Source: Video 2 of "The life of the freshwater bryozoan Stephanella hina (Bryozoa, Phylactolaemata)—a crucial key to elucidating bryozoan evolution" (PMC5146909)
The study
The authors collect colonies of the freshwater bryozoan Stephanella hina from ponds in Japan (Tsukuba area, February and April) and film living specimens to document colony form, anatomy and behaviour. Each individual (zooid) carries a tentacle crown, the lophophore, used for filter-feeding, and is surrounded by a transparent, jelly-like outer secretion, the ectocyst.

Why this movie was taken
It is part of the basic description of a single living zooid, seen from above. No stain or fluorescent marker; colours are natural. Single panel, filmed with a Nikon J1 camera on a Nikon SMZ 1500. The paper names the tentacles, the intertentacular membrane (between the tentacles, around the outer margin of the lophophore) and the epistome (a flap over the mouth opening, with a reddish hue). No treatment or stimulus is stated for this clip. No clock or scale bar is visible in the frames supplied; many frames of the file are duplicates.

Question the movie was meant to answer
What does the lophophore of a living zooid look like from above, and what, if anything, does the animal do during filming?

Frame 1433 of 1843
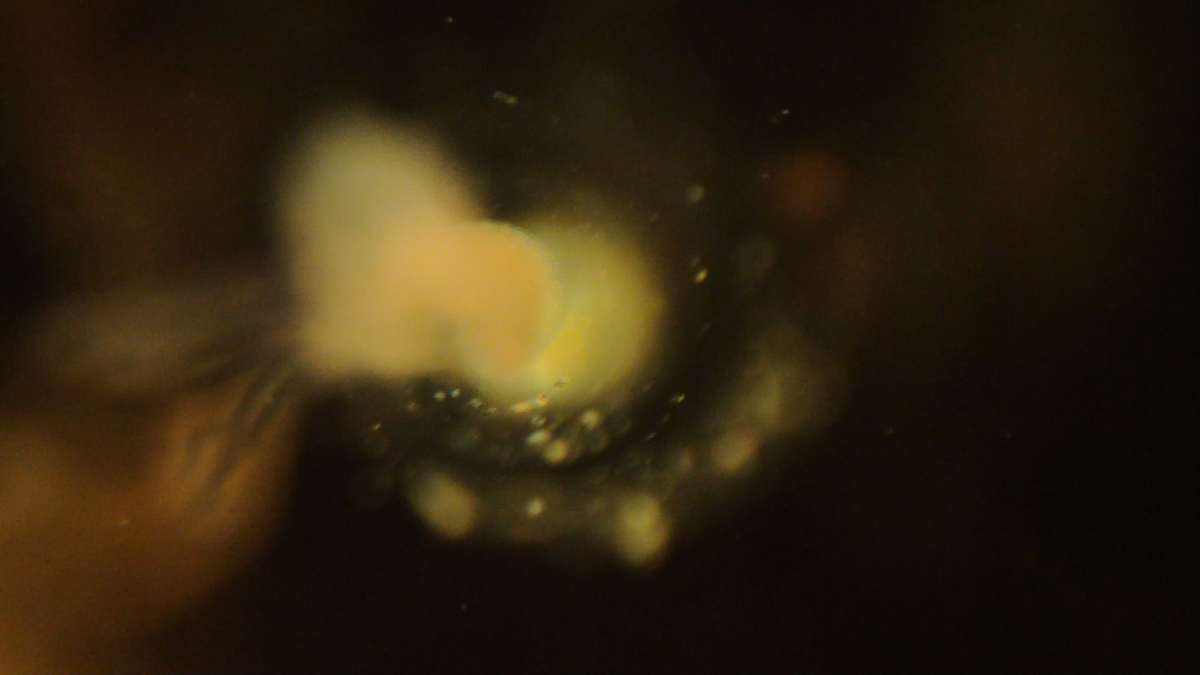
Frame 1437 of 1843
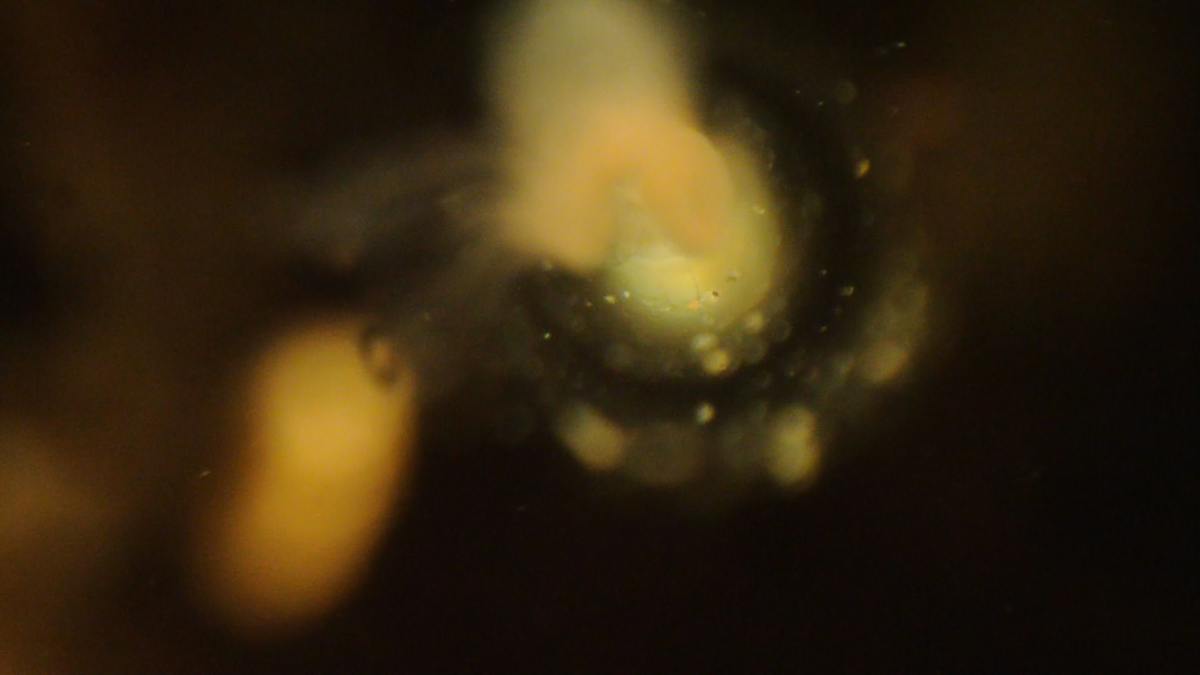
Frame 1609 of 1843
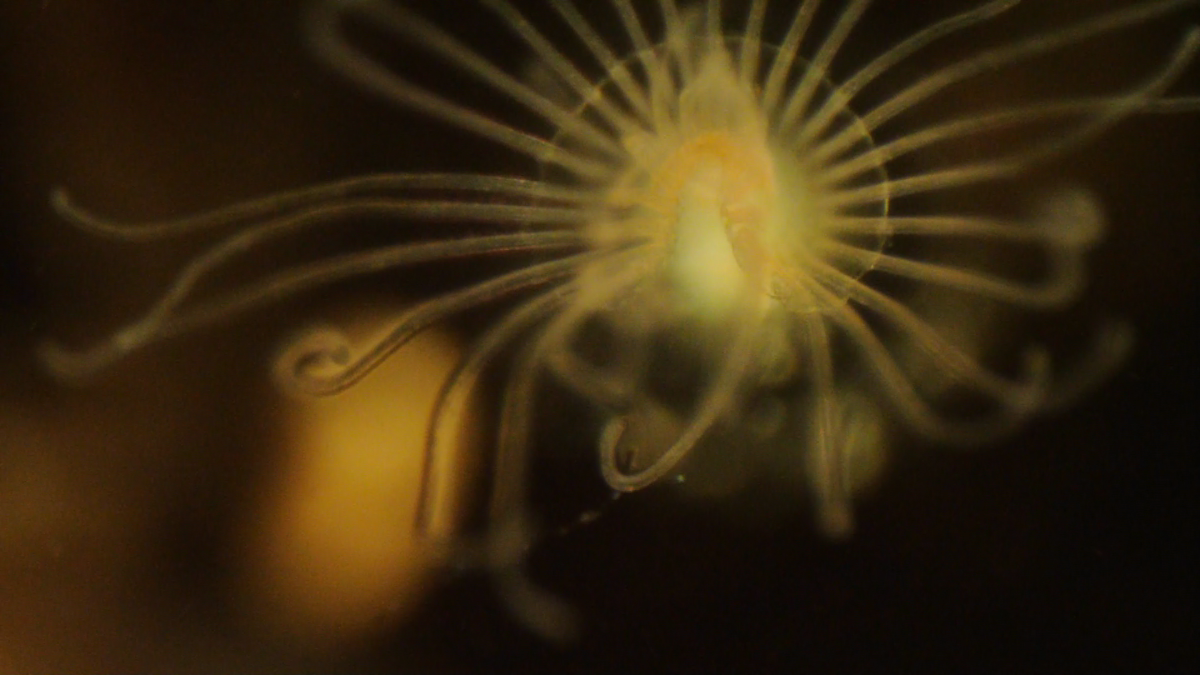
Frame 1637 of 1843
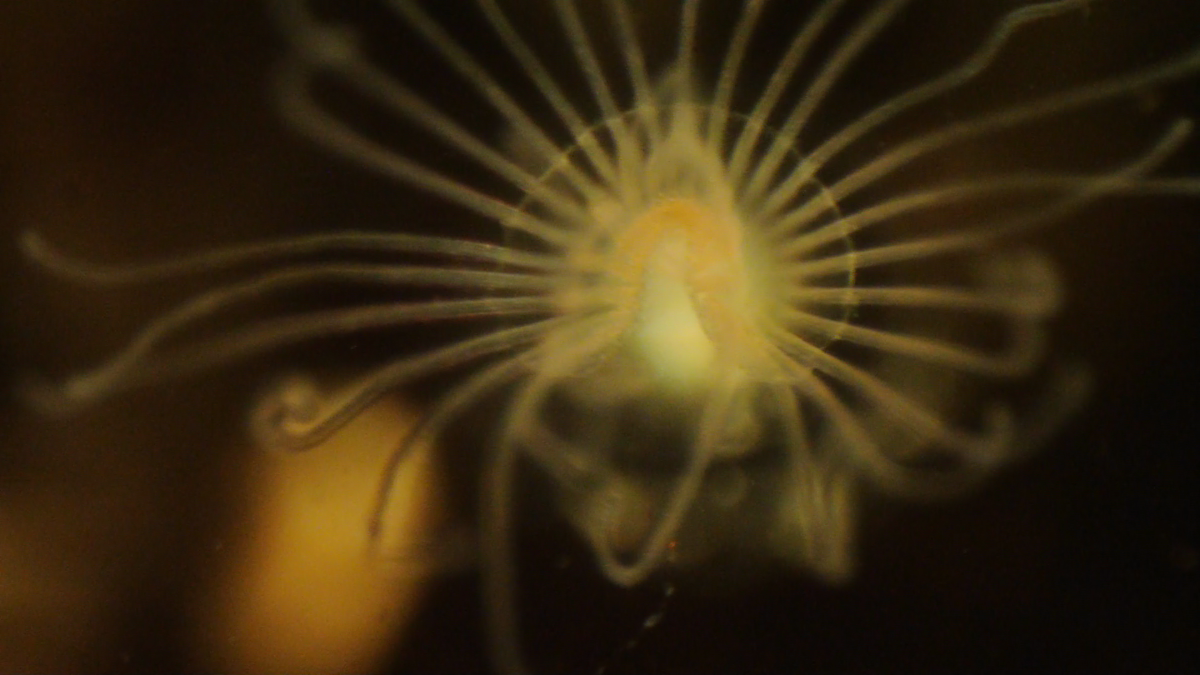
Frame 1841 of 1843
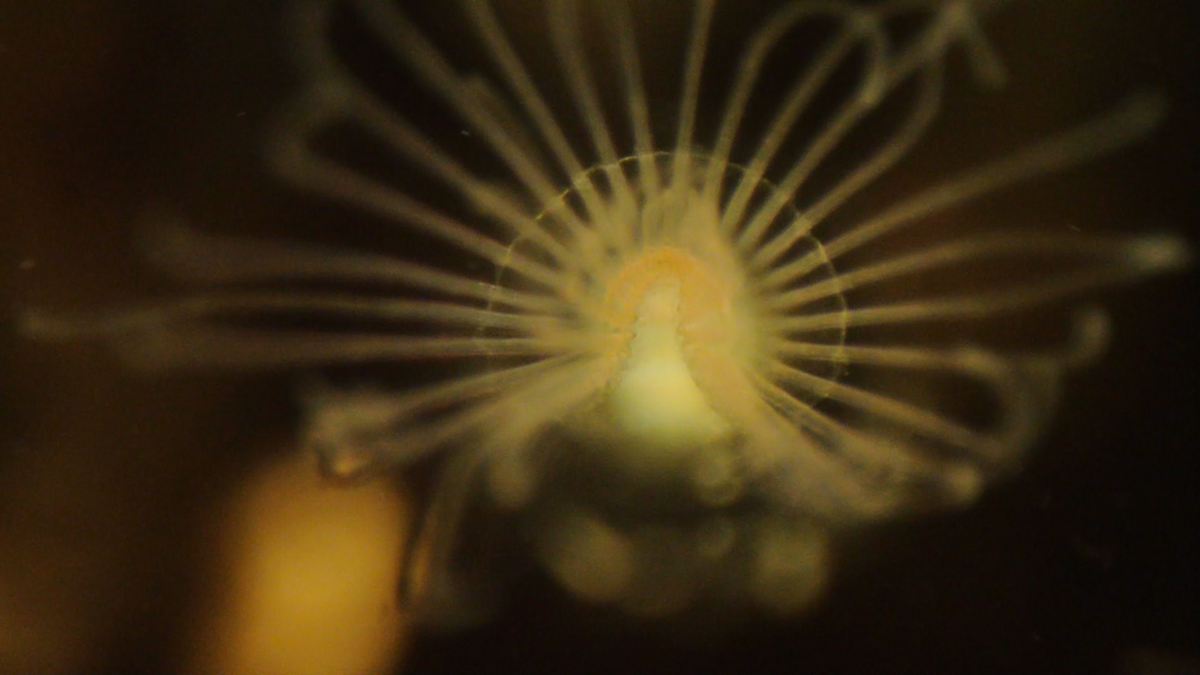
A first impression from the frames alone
A dome-shaped, ribbed translucent structure stands over the mouth region after re-eversion and is not explained by the notes. After the crown reopens, the zooid carries a rounded to peaked translucent dome just oral to the epistome. It is visible from about 1525, looks dome-like at 1578-1609, more peaked at 1637, and broad with fine ribs at 1683-1841. Before withdrawal this place held only a few short, thick-ended projections (233-413). The dome may be a group of oral tentacles bent inward and seen end-on. In other bryozoans, tentacles can fold into a cage over captured food. Alternatives are a held object or a swelling linked to the forked canal, which serves oral tentacles in phylactolaemates. If it is a cage, it would be the only sign of food handling in the clip.

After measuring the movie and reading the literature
Mouth dome is probably bunched inner tentacles
In one freshwater bryozoan, the see-through ribbed dome beside the mouth after it reopens is most likely ordinary short inner tentacles bunched together and seen almost end-on, because a ribbed bundle was already there before the animal withdrew.

A phylactolaemate bryozoan has a horseshoe-shaped tentacle crown. The outer tentacles are joined near their bases by the intertentacular membrane; a few inner tentacles stand above the epistome, the red flap over the mouth. The first reader saw a ribbed translucent dome oral to the epistome after the animal reopened and suggested a cage of oral tentacles.

The decisive test, tracing each rib to a tentacle base, could not be completed. After registration and averaging, the ribs end at the oral edge of the red arc and are not seen crossing it. This counts against a simple inner-tentacle reading, since inner tentacles lie anal to the epistome. Rib spacing, a weak measurement, is also close to what outer tentacles would show if continued inward. I therefore hold the explanation at about 0.65.

The dome itself is seen and is stable: 46 of 46 kept frames at 1661-1841 and 19 of 19 at 1541-1613 register well. It is not new. In 11 of 11 kept frames at 337-377, before withdrawal, a ribbed bundle rises from the same red edge, with separate blunt tips. Averaging also resolves the late dome into curved, tentacle-width ribs. The smooth-looking stage at 1577-1661 has lower fine contrast than the earlier and later stages, so softer focus contributes to it. The change from splayed to closed is seen, in one animal, once; its cause is untested and tilt was not matched.

A cage made of outer oral tentacles is very unlikely. In 3 of 3 frames tested, the outer ring is complete and evenly spaced across the dome sector.

In side view, one zooid in Video S4 and Fig 4b show a tuft of shorter tentacles at the epistome rim, in all three extended periods of S4. That this tuft is the dome of S2 is inference. No other opened movie gives a top view of the mouth.

The source paper does not mention a dome or cage. The nearest paper opened, on the histology of the same species, describes tentacles above the epistome supplied by the forked canals, and oral tentacles supplied by the ring canal. This also corrects the first reader's statement about the forked canal. What remains new is only a closed posture seen once.

No food particle, closing or release was seen in the sampled frames, though absence in sampled frames is not proof. The finding is most likely ordinary anatomy and of low interest. Refocusing through the dome from above and from the side would settle it.

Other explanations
Proximal ends of the outer oral tentacles plus basal membrane, blurred into a mound: about 0.13. For: rib spacing near that expected, ribs stop at the red edge. Against: free blunt tips in the same bundle before withdrawal; mound crosses the outer tentacles rather than following them.
Epistome raised or swollen: about 0.08. For: position; dome-like epistome in Fig 4b and S4. Against: the red epistome is seen separately below the pale dome.
Inner tentacles caging food: about 0.05. For: closed rather than splayed after re-eversion. Against: no particle, closing event or release in sampled frames; persists 46 of 46 frames.
Oral tentacles bent into a cage: about 0.03. Against: 0 outer tentacles missing in 3 of 3 frames.
Held object or mucus: about 0.03; resolved into ribs by registration.
Forked-canal swelling: about 0.01. The first reader's premise is wrong: the ring canal serves oral tentacles.
Unassigned: about 0.02.

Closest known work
Nearest: PMC7654017 (opened, passages), same species: 32-34 tentacles, eight oral tentacles on the ring canal, tentacles on the anal side above the epistome supplied by unfused forked canals. Same structure; it does not, in the passages read, describe its posture in life. Left as new: only the closed posture of that tuft after one re-eversion.
PMC6105306 (opened, passages): Lopophus crystallinus has an inner tentacle row directly above the epistome; other species, fixed tissue.
PMC4603689 (opened, passages): inner-row tentacles just behind the epistome in other phylactolaemates.
Searches for tentacle cages returned no matching behavioural paper; none opened, so caging elsewhere remains unverified.

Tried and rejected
Tracing ribs to bases by registration and averaging: 76 of 76 kept frames in three windows registered, ribs sharpened, bases still not resolved. Rib counting by line profile: 2-5 unstable peaks per row, not used as support. Missing outer tentacle: 0 found; the same profile detects all visible outer tentacles, and a loss should give a gap near 25 degrees. Matching top view in other movies: none. Eversion frames 1449-1521: too blurred to show where the ribs begin.

